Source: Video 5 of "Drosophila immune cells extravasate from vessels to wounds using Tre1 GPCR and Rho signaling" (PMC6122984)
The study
The authors film hemocytes (fly innate immune cells) in the wings of living Drosophila pupae, to test whether late pupal wing veins can be used to study how immune cells behave in vessels and respond to nearby laser wounds.

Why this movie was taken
It belongs to the basic description of hemocytes in wing veins, apparently at about 75 h after puparium formation, when the wing is folded, and apparently without a wound. The caption gives no details. The colours fit the paper's usual line: ubiquitous Moesin-GFP (green, actin-binding reporter, outlines epithelial cells) and mCherry-Moesin driven by srp-Gal4 (red, hemocytes). Exact genotype and stage are not stated for this file; what the yellow/orange spots are is not stated. One panel, confocal or light-sheet. Coloured lines drawn on the frames appear to be tracks of individual objects over time. The printed clock runs from 0 to 25 min over 45 frames (about 34 s apart if evenly spaced). A scale bar is shown without a length.

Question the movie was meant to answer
How do individual hemocytes in the wing veins move over time, and in which directions?

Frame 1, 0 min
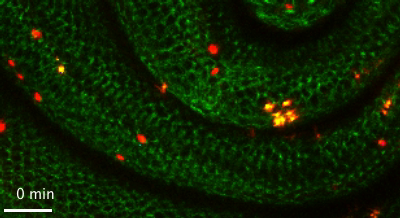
The pupal wing is two epithelial sheets, here apparently thrown into deep folds inside the pupal case. Veins run between the sheets as narrow fluid-filled channels, and hemocytes, the fly's macrophage-like cells, occupy them. In other work these cells patrol by crawling on actin-rich protrusions, engulf debris and move toward wounds, while hemolymph flow can also carry loosely attached cells. The movie asks which of these dominates in an apparently unwounded wing: steady directed crawling, random wandering, or passive drift.

At the start, Moesin-GFP marks the cortical actin of a continuous epithelial mesh, with no visible wound gap. The dark curved bands are probably clefts between folds rather than vein lumens. Single hemocytes carrying mCherry-Moesin are sparse and mostly compact and oval. Several sit in a loose file along the edge of one fold, which suggests a vein confines them there, though the vein walls are not distinct. A more ragged object with short projections lies at another fold edge and could be a spread hemocyte.

The clustered bodies bright in both channels are unidentified; they may be autofluorescent material or debris-laden hemocytes. One frame cannot show who is moving, so persistence and direction remain open.

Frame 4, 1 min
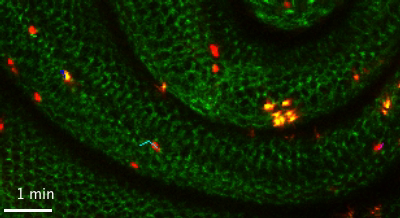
Individual hemocytes are already on the move, and not all in the same direction. Two compact cells in the outer fold each travel about one and a half body lengths in parallel along its curve, both making their largest step in the middle of the interval. Farther back along the same fold, one cell in the edge file closes on its neighbour in the opposite direction, another shifts that way too, and a third stays put. A hemocyte on the far side of the fold also moves toward the advancing pair. With the epithelial mesh steady, tissue drift cannot explain this, and the mixed directions argue against one bulk flow through the fold. A local pulse of hemolymph could still have nudged the parallel pair.

The solitary body bright in both channels pauses, sends a faint mCherry-Moesin fringe forward, then advances after it. That suggests actin-driven crawling and makes it probably a hemocyte carrying engulfed material rather than inert debris. The bright cluster and the spiky object at the fold edge stay in place.

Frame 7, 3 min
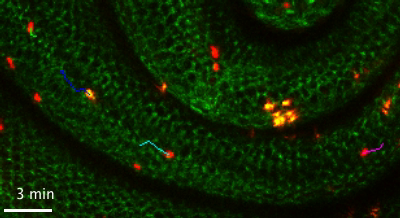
Hemocytes in the outer fold now keep individual courses, which favours self-propelled crawling over drift. The two cells that had travelled in parallel uncouple: one continues about one and a half body lengths in small, even steps, while its neighbour barely advances. A shared hemolymph pulse therefore looks less likely to be driving them now, although uneven adhesion could also hold one back. From the far side of the same fold, another hemocyte keeps coming toward them at a similar pace, so opposed headings persist without one bulk current.

The body bright in both channels covers the most ground. It elongates, rounds up as its path bends sideways, then lengthens again with mCherry-Moesin extending ahead, consistent with cycles of actin-driven protrusion and body retraction.

At the fold's other end, one hemocyte stretches and creeps the opposite way, and two abutting bodies in the edge file become one elongated profile, either touching cells or two lobes of one cell. The bright cluster and spiky object stay anchored, and no shared target is evident.

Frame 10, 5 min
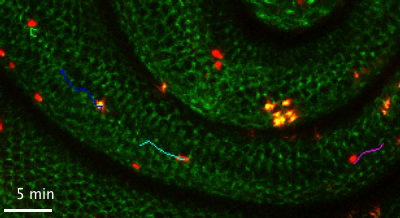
Hemocytes in the outer fold keep crawling in opposite directions, each with its own rhythm. The two cells heading toward each other still advance in small steps. The one moving away from the edge file gradually speeds up and stretches along its path, while the oncoming cell stays compact and holds a steady pace. The former partner of the first cell barely moves, which again argues against shared flow.

The hemocyte bright in both channels moves quickly at first, then nearly stops. Its mCherry-Moesin fringe turns irregular around the stalled body, perhaps because it is probing with protrusions before choosing a heading.

Contacts form and break independently. In the next fold inward, a large and a small hemocyte close their last gap and come to abut; the larger does most of the moving. In the edge file, the merged profile separates: one body leaves, the other stays, which favours two cells in brief contact over two lobes of one. Embryonic hemocytes repel each other on contact (PMC4398973), but one departure cannot show that here. A hemocyte in the innermost fold also pauses, then moves, so stop-and-go motion is not confined to one fold.

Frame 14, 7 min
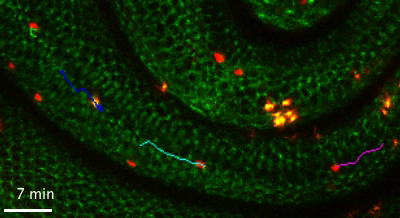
Hemocytes change heading independently of one another, which points to each cell setting its own polarity. The hemocyte bright in both channels ends its stall by reversing: after holding position for about a minute, it slips back along the path it came by, as if its front had collapsed and re-formed at the rear. Elastic retraction of an extended cell could also explain so short a return. The former partner of the first tracked cell now creeps slowly back toward the edge file, while that cell keeps going the other way and the oncoming cell still closes on it. Flow could hardly do this within one fold.

In the next fold inward, two abutting hemocytes stay together, then the smaller one leaves, covering most of about two body lengths in the last step while the larger stays put. Contact repulsion would fit, but only one cell departs, and a brief local current could also have carried it off. The spiky object and bright cluster stay fixed.

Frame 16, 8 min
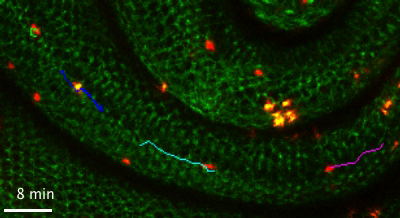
The two hemocytes that had been touching in the inner fold now move away from each other along differently angled paths, as if each followed one arm of a bend or branch. The smaller keeps going, with its bigger step first. The larger begins by stretching away from its former neighbour, then moves more than a body length. Departures that start at different times and diverge make a shared current unlikely and fit contact repulsion better, though two independent headings remain possible.

In the outer fold, the hemocyte bright in both channels sustains its reversal. It elongates along its old path, then rounds up near the earlier bend, a retreat of about three body lengths in all since it turned. That is too far for simple elastic recoil, so the cell has probably rebuilt its front at its former rear.

The two approaching cells still close their gap in small steps, while the former partner creeps toward the edge file. Another hemocyte in this fold waits, then stretches and shifts the opposite way. Headings therefore persist in some cells and flip in others.

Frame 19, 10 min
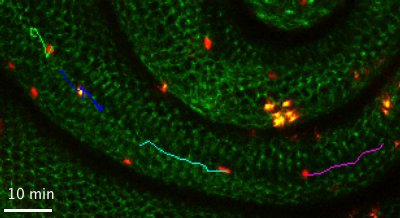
Hemocytes in the outer fold switch between lingering and directed crawling, each on its own schedule. One that had been circling in place now sets off, travels about two body lengths in roughly the first minute toward the hemocyte bright in both channels, then nearly stops. That looks like a cell probing until one front wins. Meanwhile a nearby cell on the fold's outer edge creeps the other way, so a local current is unlikely to have carried the first.

The dual-channel hemocyte ends its retreat and edges about half a body length back, perhaps beginning another reversal. The two approaching cells close roughly a third of their gap: the one leaving the edge file side stays stretched, while the compact oncoming cell accelerates rather than holding its earlier steady pace. Whether they sense each other is unknown. The former partner has stopped creeping.

In the inner fold, the smaller separated hemocyte keeps going but shortens each step and dims, probably as it sinks below the focal plane. The larger stalls and changes shape, so any contact-induced push was brief for both cells.

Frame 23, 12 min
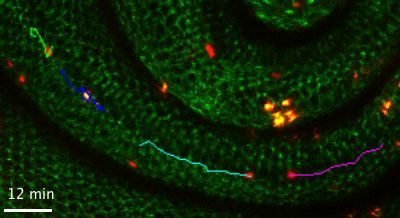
Two hemocytes crawling toward each other in the outer fold nearly halve their gap, though they have not touched. The one that left the edge-file side supplies most of the closure, with larger steps in the second half, and goes from stretched to compact as it advances, as if its rear had caught up with its front. The oncoming cell moves about half as far, with a faint mCherry-Moesin fringe ahead of it, probably an actin-rich protrusion. Two cells approaching along the same line could be attracting each other, or merely sharing a narrow vein path.

The dual-channel hemocyte keeps going in short, even steps, so the suspected second reversal was real. The former partner also reverses: after resting, it starts to follow its old companion. Meanwhile a cell on the fold's outer edge heads the opposite way, speeding up slightly as it nears another hemocyte, and the recently launched cell barely moves. Such mixed behaviour still fits self-driven crawling better than flow. In the inner fold, the larger hemocyte lengthens and creeps again, ending its stall.

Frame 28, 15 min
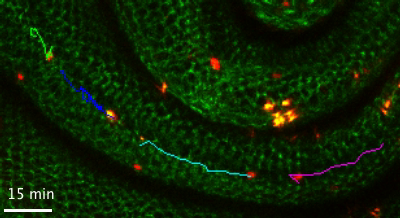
Two hemocytes approaching each other in the outer fold stop closing while still about four body lengths apart, and the oncoming one reverses. It holds briefly, then backs away in small steps, while its opposite number from the edge-file side stalls. This weakens mutual attraction. Repulsion by direct contact is also unlikely across so wide a gap, unless very long protrusions are too faint to see, and reversals occur in this wing without a nearby partner, so coincidence remains possible.

The dual-channel hemocyte now sustains its renewed heading past its earlier turning point, with larger steps late on and a stretched mCherry-Moesin front. A small dual-bright particle appears ahead and moves the same way along the same route, about one and a half times as fast. It may be drifting debris, a cell fragment or the tip of an unseen extension; whether the cell is pursuing it is unclear.

On the outer edge, the hemocyte that had lingered there quickly leaves the field once its follower has come within about two body lengths, and the follower then stops. That could be one cell displacing another, or two independent schedules. The larger inner-fold cell creeps steadily and shortens. The spiky object and bright cluster remain anchored.

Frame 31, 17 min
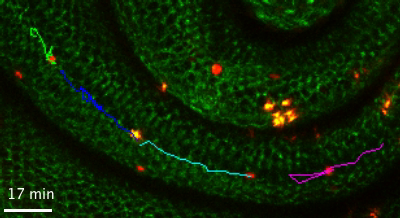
The oncoming hemocyte in the outer fold commits to its reversal. After barely moving, it covers more than three body lengths back along its old route, each step larger than the last, while the cell it had faced stays stalled. That slow start followed by acceleration probably reflects a new actin-rich front being assembled and then gaining traction. The increasing speed as it moves away suggests a contact cue, if there was one, was not needed to sustain the retreat. Retracing the old route suggests a vein guides it.

The dual-channel hemocyte advances at a similar overall rate, stretched at first, then slower and more compact as its rear catches up. The small particle ahead moves more slowly than the cell, so it no longer outpaces it, and fades before visible contact. It may have left focus; engulfment is not shown.

In the inner fold, the larger hemocyte slows and rounds up, consistent with losing polarity or loosening adhesion. Persistence is still episodic.

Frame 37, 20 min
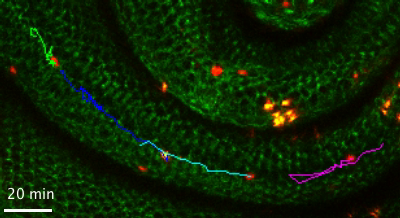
Hemocytes alternate between crawling and pausing even on shared routes, which points to the vein setting the path and each cell setting its own pace. The dual-channel hemocyte now follows the route its tracked neighbour took earlier, advances about three body lengths in shrinking steps, then stalls and becomes compact, well before reaching that neighbour. A small dual-bright particle is again visible about one and a half body lengths ahead, travels the same route and stops when the cell stops. Moving and halting together suggests it is the tip of an unseen extension or a fragment the cell pushes or tows, more than free debris. The neighbour only jitters around its stopping point. The retreating hemocyte keeps its heading, but it no longer accelerates: it sidesteps midway, makes one larger step, then slows, perhaps because its front briefly splits or re-forms.

In the inner fold, the large rounded hemocyte stays put while its former contact partner comes back. That smaller cell had stayed visible, only dim, where it had stopped; it brightens as it sets off, probably by coming into focus, then retraces its outward path, quickly at first and then more slowly, roughly halving the gap. Any repulsion from the first contact therefore did not last. Slowing before contact could reflect sensing the other cell or simply loss of polarity. The outer-edge hemocyte creeps the opposite way to the dual-channel cell, still arguing against a common current.

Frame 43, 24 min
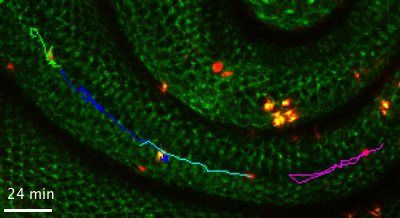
The two inner-fold hemocytes meet again: the smaller, elongated cell closes the remaining gap in small steps and ends against, or nearly against, the large one, which has shifted only slightly. The slowing seen before therefore did not stop the approach, and any repulsive cue did not act at a distance. Whether they separate again is not yet shown, and overlap at different depths could mimic contact.

In the outer fold, the retreating hemocyte keeps its heading for more than one and a half body lengths, slowing in the second half, while the cell it once faced stays stalled. The dual-channel hemocyte holds its place with the small bright particle parked just over a body length ahead. Late on the particle fades and the cell slips back nearly half a body length, as expected if a forward extension were being withdrawn, though a particle leaving focus would look the same. The hemocyte beyond it also backs along its own path. Such short returns could be recoil or new reversals.

Another dual-bright body near the fold's inner edge, beside a smaller one, brightens and changes from elongated to compact without travelling, suggesting a living, perhaps debris-laden cell. Shared routes with independent timing still favour vein-guided crawling over flow.

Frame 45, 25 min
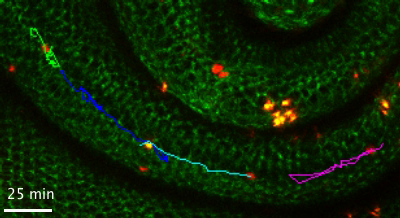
Hemocytes turn the small backward slips seen before into real reversals. The dual-channel hemocyte now retreats about one and a half body lengths along its old route, slowly at first and then faster, with a faint mCherry-Moesin fringe at its new leading side. With the earlier slip, that is probably too far for elastic recoil alone and suggests a new actin-driven front gaining traction. The neighbour beyond it also keeps backing, by nearly a body length. Both move the same way, but the retreating cell farther along the fold creeps oppositely, its former counterpart stays stalled, and an outer-edge cell edges slightly the opposite way, so one bulk current still explains little.

In the inner fold, the smaller hemocyte shortens and presses closer to the large one, which becomes less round and shifts slightly toward it. No repulsion is visible yet, though overlap in depth remains possible. In embryos, hemocytes that run into a static cell do not repel either (PMC4398973), and the large cell here had been nearly still.

Over 25 min, these hemocytes mostly crawl back and forth along shared, probably vein-guided paths, with individual pauses and reversals and no common target.

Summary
In the apparently unwounded pupal wing, hemocytes move independently between the epithelial sheets, probably along veins whose walls are not resolved here. Moesin-GFP shows the epithelial mesh staying in place, so the cells travel relative to the tissue. Outer-fold hemocytes keep to two narrow curved routes, one inside the fold and one along its outer edge. On the inner route, two hemocytes crawl toward each other until about 12 min while the dual-channel hemocyte advances several body lengths, stalls by 5 min, retreats by 8 min, passes its earlier turning point by 15 min and retreats again at 25 min. Of the approaching pair, one stops from about 12 min; the other turns back about four body lengths short of it and has nearly regained its starting place by 25 min. A fourth cell circles, sets off around 8–9 min, then lingers and backs up. In the inner fold, two cells come into contact by 5 min and separate after about 6 min; the smaller one stops, dims, then returns to apparent contact with the same partner by 24–25 min. mCherry-Moesin fringes and cycles of stretching and rounding suggest actin-driven crawling. The bright cluster and the spiky object stay anchored.

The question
The movie answers it in large part. Individual hemocytes crawl in both directions along shared, curved paths, mixing persistent runs, pauses and reversals, with no common target. Until 12 min the approaching pair move in opposite directions along one route at every step, so neither a steady nor an oscillating bulk current shared along that route could drive both. Net results differ: the cell that stalls moved almost straight, whereas its counterpart ends close to where it began and the dual-channel cell travels about twice its net displacement. Brief local flow could still contribute. Only four cells carry tracks, the scale bar has no length, vein walls are indistinct and depth is unresolved. Absolute speeds, population bias and strict confinement to veins therefore remain open.

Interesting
First, hemocytes retrace routes: one nearly returns to its start by 25 min, the dual-channel cell enters a neighbour's path, and four cells on the inner route stray from one smooth curve by less than a cell width. Narrow veins could impose a one-dimensional track, or cells could follow deposited matrix. Route sharing is well supported, its cause is not. Labelling vein walls and matrix, then widening veins genetically, would separate these.

Second, the same inner-fold pair touches, separates and touches again, so contact does not keep these cells apart for long. Embryonic hemocytes repel when their lamellae collide, but not when one meets a static cell (PMC4398973), and the large cell is nearly still at the second contact. The outer-fold pair parts too far apart for contact repulsion to be likely. Confidence is low, with so few encounters and possible overlap in depth. Many encounters filmed in three dimensions could be compared with simulated independent walkers.

Third, the dual-channel hemocyte reverses repeatedly while carrying bright material, and a small particle with the same two signals runs ahead of it, halts when it halts and fades as it turns back. It may be a debris-laden cell whose cargo leaves it motile, with the particle in a thin extension. Its motility is well supported; the cargo's identity and the link to the particle are guesses. Spectral imaging, lysosome and apoptotic-cell markers, a membrane label and comparison with unladen cells would test this.

